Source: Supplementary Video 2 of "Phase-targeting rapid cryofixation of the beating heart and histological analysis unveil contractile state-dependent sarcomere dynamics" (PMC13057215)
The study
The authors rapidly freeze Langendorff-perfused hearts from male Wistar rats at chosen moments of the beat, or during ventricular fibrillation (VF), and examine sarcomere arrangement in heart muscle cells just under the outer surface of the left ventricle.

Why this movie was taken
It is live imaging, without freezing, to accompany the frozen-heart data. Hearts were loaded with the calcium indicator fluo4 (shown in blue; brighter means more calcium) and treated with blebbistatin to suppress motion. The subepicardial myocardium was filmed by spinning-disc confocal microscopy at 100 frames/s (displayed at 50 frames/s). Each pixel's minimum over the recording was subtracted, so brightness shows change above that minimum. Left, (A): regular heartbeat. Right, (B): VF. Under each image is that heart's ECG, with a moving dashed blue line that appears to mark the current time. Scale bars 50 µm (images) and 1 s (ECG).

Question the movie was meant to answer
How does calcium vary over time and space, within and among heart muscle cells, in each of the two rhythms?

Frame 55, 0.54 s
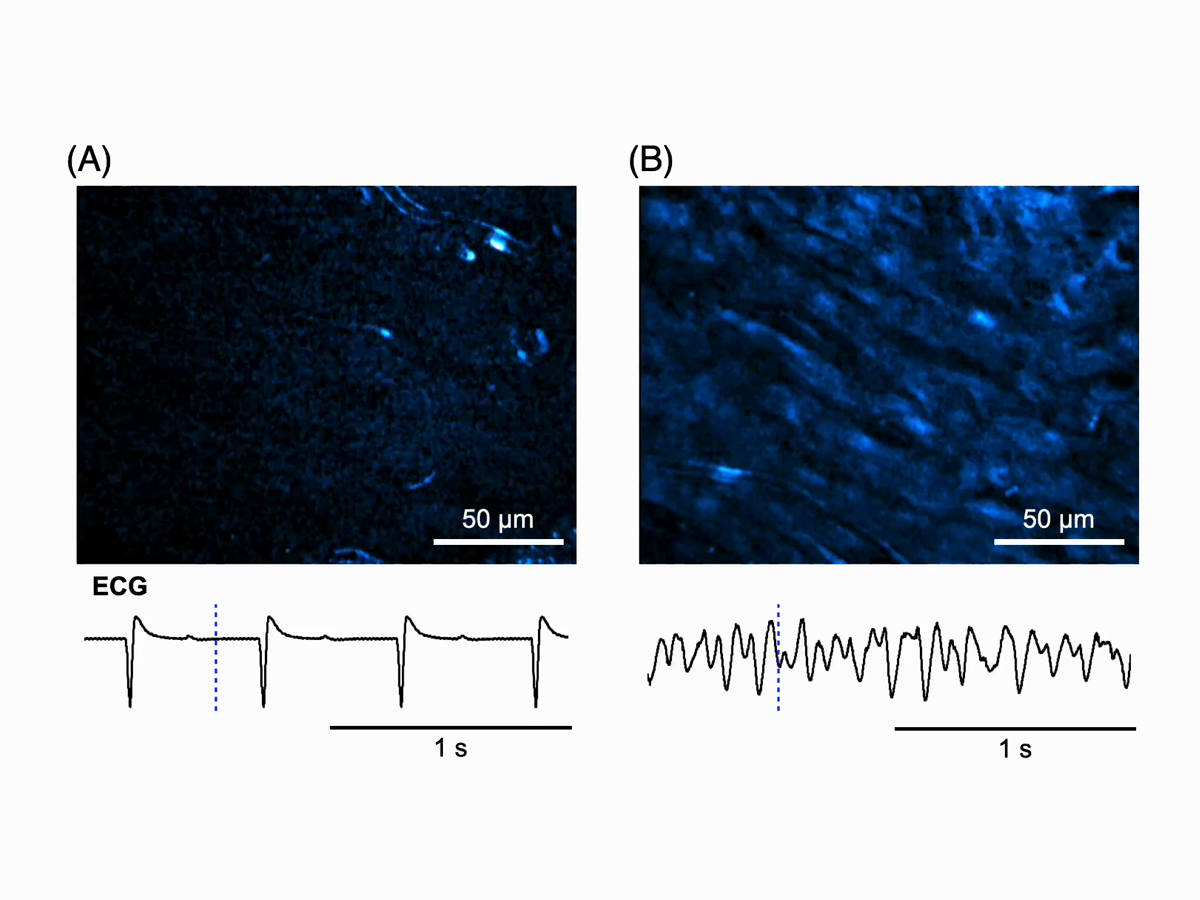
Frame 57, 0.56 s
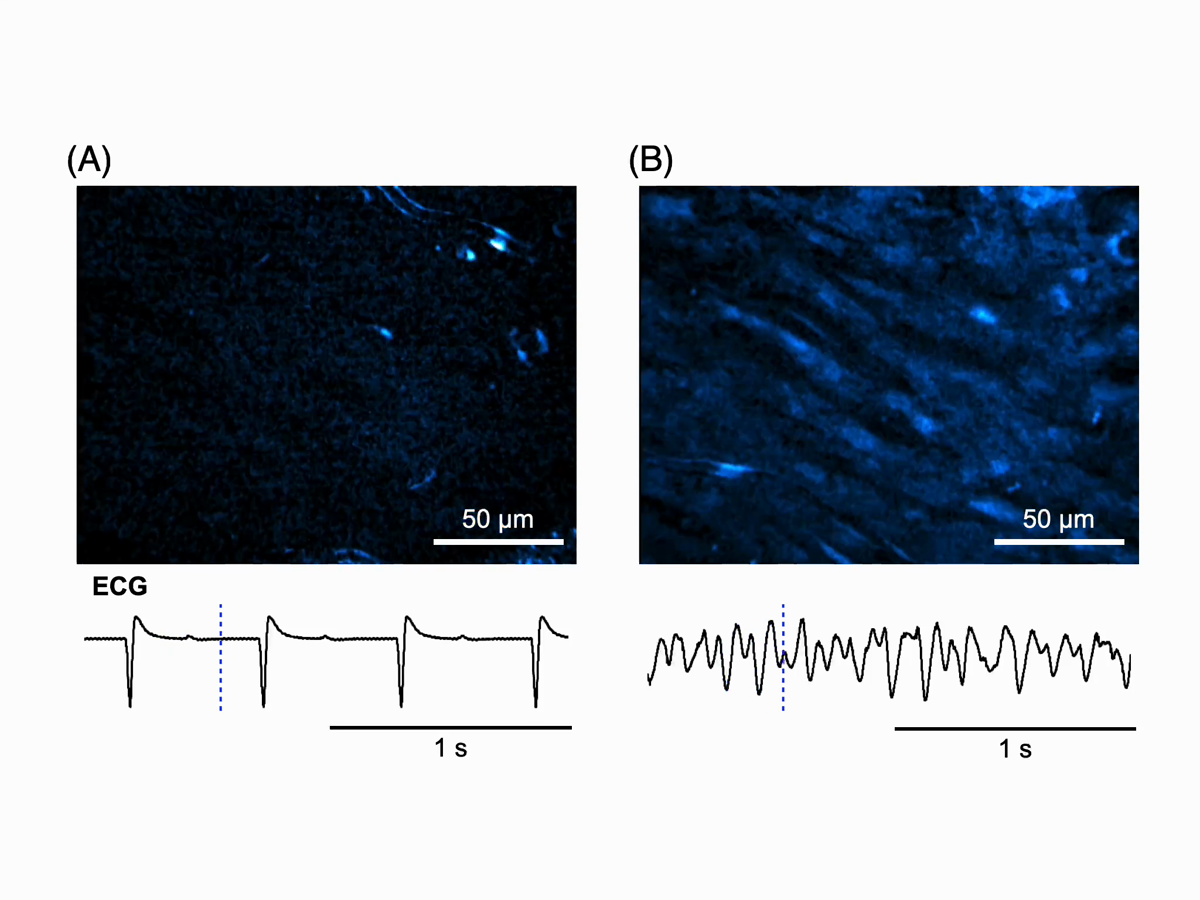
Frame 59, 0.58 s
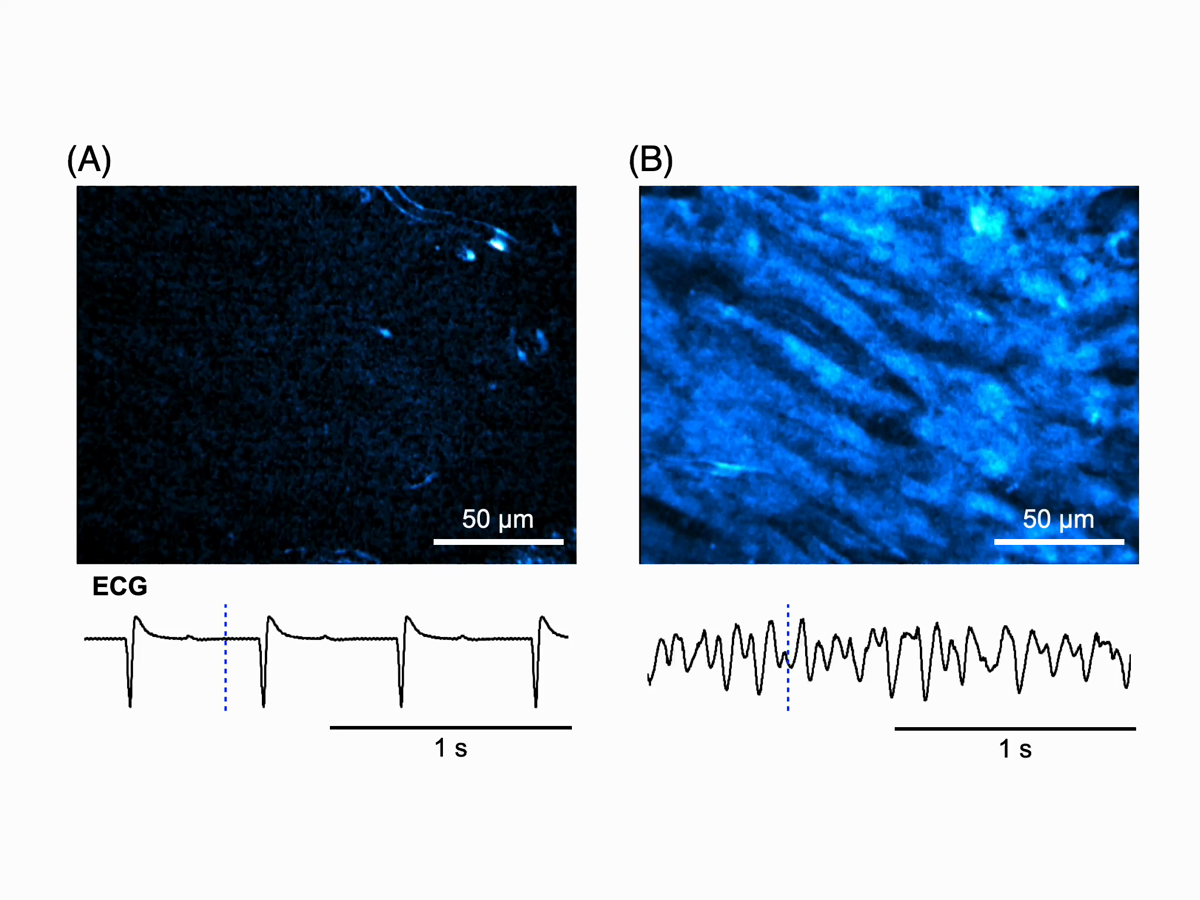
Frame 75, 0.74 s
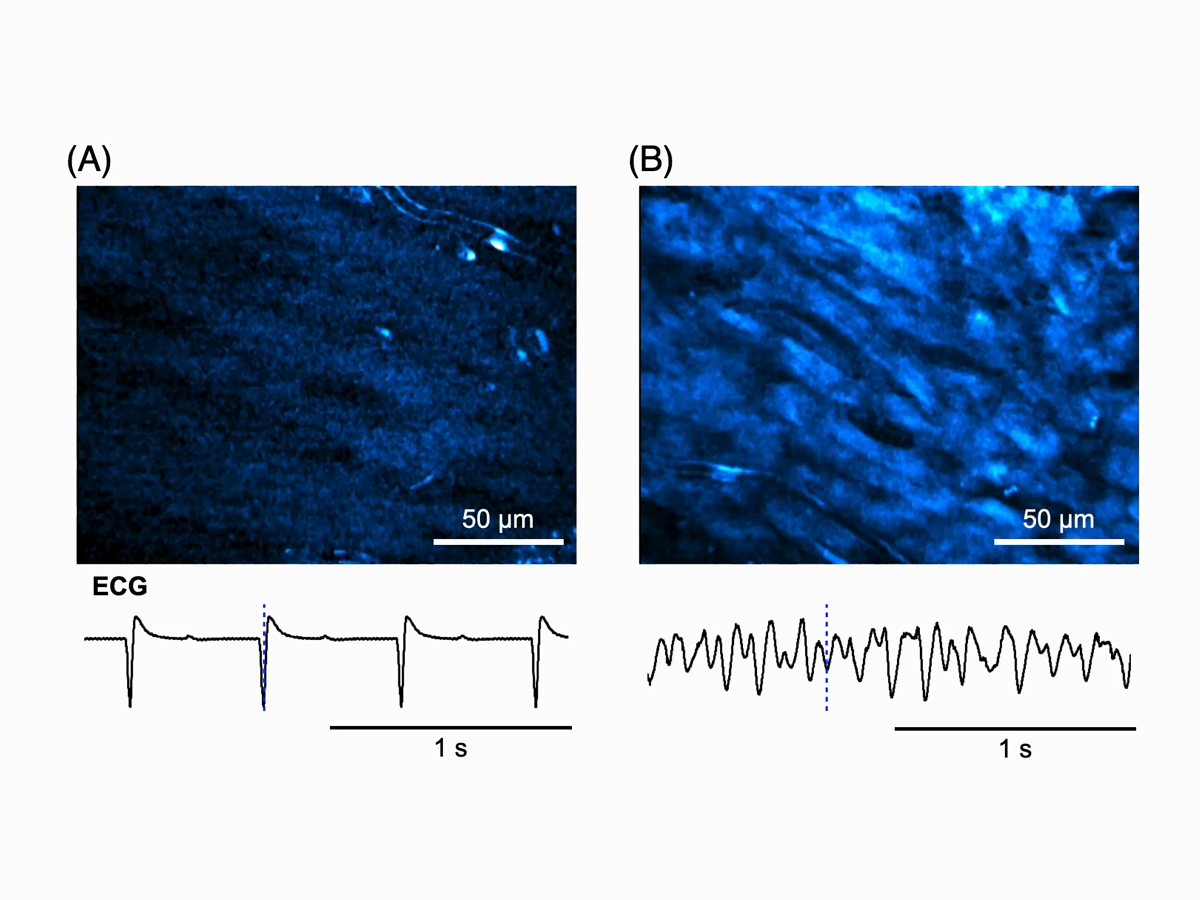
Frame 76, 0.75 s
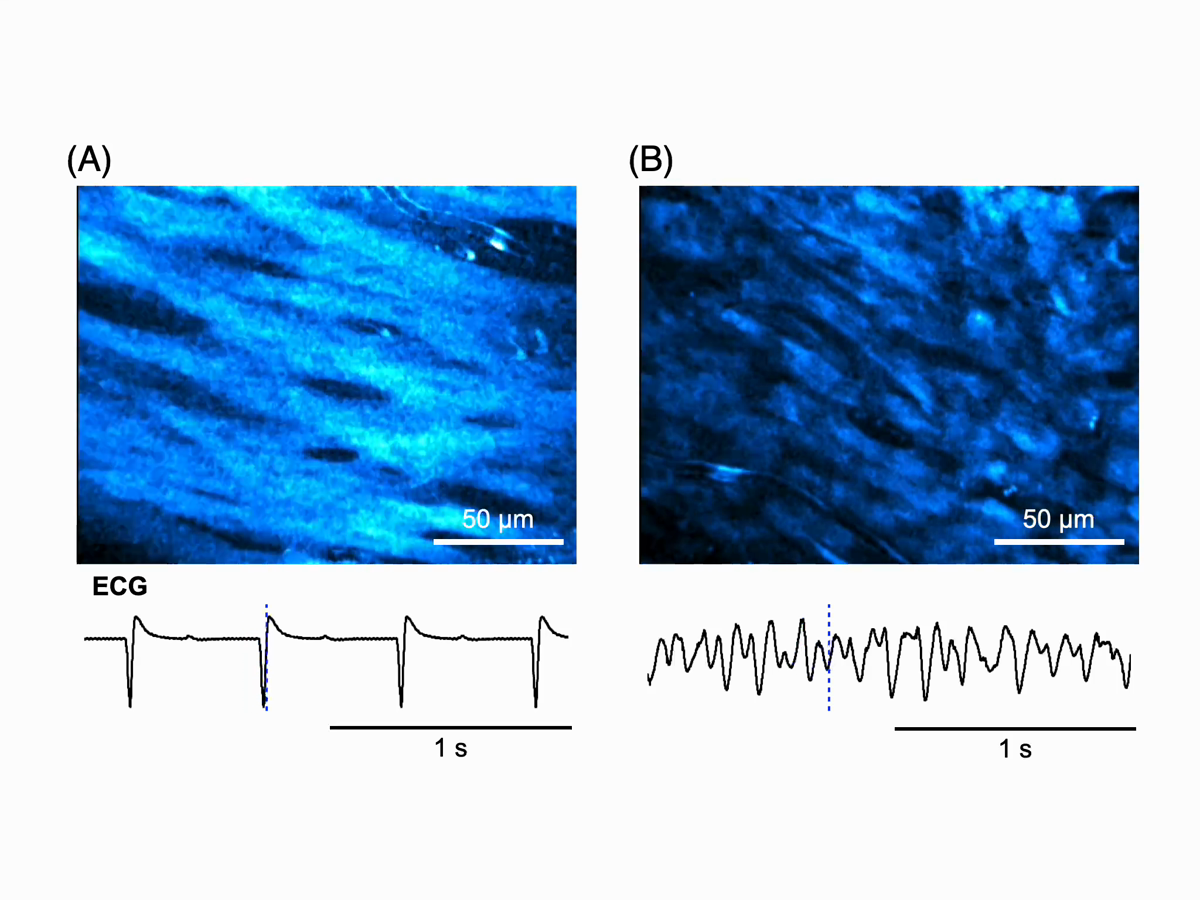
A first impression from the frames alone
Strong VF releases seem to shift from every second to mostly every third activation. The notes give near-regular VF upstrokes about 0.07 s apart. Strong or fairly strong ones fall near 0.43, 0.58, 0.71, 0.91, 1.13, 1.33, 1.47, 1.67 and 1.88 s. Counted in activation cycles, the gaps are roughly 2, 2, 3, 3, 3, 2, 3, 3. The earlier notes describe alternans and loss of strict alternation, but not this later tendency to period three. If real, VF calcium in this tissue is not simply random: myocytes driven faster than they can recover may move between 2:1 and 3:1 response patterns, as driven excitable systems can. The run is short, and which releases count as strong is a judgement.

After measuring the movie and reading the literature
Fibrillating heart's calcium pulses show short memory
In one two-second film of one fibrillating rat heart, the size of each calcium pulse could be partly predicted from the two pulses before it, but the claimed switch from strong pulses every second activation to every third is not established.

The tests that would settle the cause are missing: there is no voltage signal, no store-calcium signal and no second fibrillating heart. What follows concerns 29 activation slots in one field of one heart.

Calcium rises about every 68 ms, with very unequal sizes. All nine strong events named by the first reader are there, and their gaps are as stated, at one threshold. The claimed shift from every second to every third activation is not established. Two gaps of three come before the chosen window, and a gap of two returns late. Seven of ten gaps are threes, without trend (p = 0.42). A process with fixed rules gives an equal early-late difference in 7-16% of runs; only a split chosen to suit the claim reaches p = 0.02. Even shuffled data have peaks 2.95 apart.

The sizes are nevertheless probably not random. Two earlier releases explain 77% of the variance of the next, with p <= 0.0023 in each segment tested. A rule fitted to the first half predicts 13 later releases well (R2 = 0.73). The reverse prediction of 12 is poor (R2 = 0.18). The three-activation correlation is 0.43, p = 0.014 after correction for lags tried, but without the last five slots it is no longer significant (0.24, corrected p = 0.28), although the 2.65-activation spectral peak remains (p = 0.004). The correlation is positive in 369 of 384 tiles, which shows a shared rhythm, not 384 replicates. In-plane motion correction leaves the amplitudes unchanged.

I infer that release has not recovered when the next activation arrives. Models with slow release recovery give such rhythms, and paced rabbit hearts show refractory release in alternans. A nearly equal rival is failed or partial excitation: slots 1, 25 and 28 are almost silent, with rises in 33, 13 and 69 of 384 tiles. Other weak slots still rise in half or more of tiles, which fits weak release but does not exclude passive spread. The ECG shows 7.3 and 14.5 Hz, not a three-beat rhythm.

The source paper calls the dynamics chaotic; its VF text, Fig. 7, the supplement and Supplementary Fig. 6 contain no amplitude analysis. The nearest opened paper is a model with 3:1 and 4:1 calcium rhythms. Wang et al. 2014, on refractoriness in fibrillation, could not be opened and may already hold the result. I rate this a new case of a known kind.

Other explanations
1. Conduction block or alternating wavefronts, probability 0.4. For: slots 1, 25, 28 almost silent; field-wide synchrony, first component 77% of variance. Against: rises in about half or more of tiles in several other weak slots, though these could be electrotonic or out-of-focus. The deciding test, simultaneous voltage, cannot be run.
2. True 2:1 to 3:1 shift, 0.12. For: lag 3 0.60 late against 0.09 early; selected split p = 0.02. Against: early 3,3 gaps, a later 2, and p = 0.07-0.51 in unselected tests.
3. Random sizes plus peak picking, 0.12. For: shuffled peaks lie 2.95 apart; lag 3 not significant without the last five slots. Against: two-lag regression p <= 0.0023 in every segment and spectral p = 0.004 without those slots.
4. Motion, repeated frames, display scale, 0.05. Amplitude order survives in-plane correction, repair, ranks and rescaling. Axial motion untested.
5. Whole-heart electrical 3:1 rhythm: not supported; ECG peaks 7.28 and 14.5 Hz, little at 4.5-6.2 Hz.

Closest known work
Nearest opened: PMC3563653, model rabbit myocyte: slow ryanodine-receptor recovery gives 3:1, 4:1 or seemingly chaotic calcium rhythms. Same kind of pattern; differs as a paced single-cell model. Left as new: a beat-by-beat amplitude series with two-activation memory in one VF heart.
PMC5071909 (opened): model with refractoriness; alternans, a period-3 state, irregular dynamics. Model only.
PMC8144333 (opened): paced rabbit hearts; refractory release in alternans. Period 2, no VF analysis.
PMC7264405 (opened): rabbit hearts paced above about 8 Hz show half-frequency contraction without loss of capture, calcium alternans suggested; blebbistatin slows VF. No VF calcium amplitudes in passages read.
PMC10751849 (opened): paced human ventricles, voltage periods 4, 6, 8; not period 3.
PMC4000583 (Wang et al. 2014, attempted, not in the open collection; known from its title and citation in PMC8144333): ryanodine-receptor refractoriness during alternans and fibrillation. It may already contain this.

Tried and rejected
Motion, repeated frames, clipping and display nonlinearity as causes. One-lag memory alone (matches lag 3 in 0.08% of simulations). Preceding interval (r = 0.25). ECG 3:1 component. Amplitude-foot correlation of -0.83 not used, because the foot is part of the amplitude. Direction of spread not measured; most of the rise takes one or two frames. Dropped from my earlier draft: a constant three-activation calcium budget as a separate finding, since a 2.7-activation rhythm implies it. Ten searches surfaced no beat-by-beat VF calcium amplitude series in titles and openings.

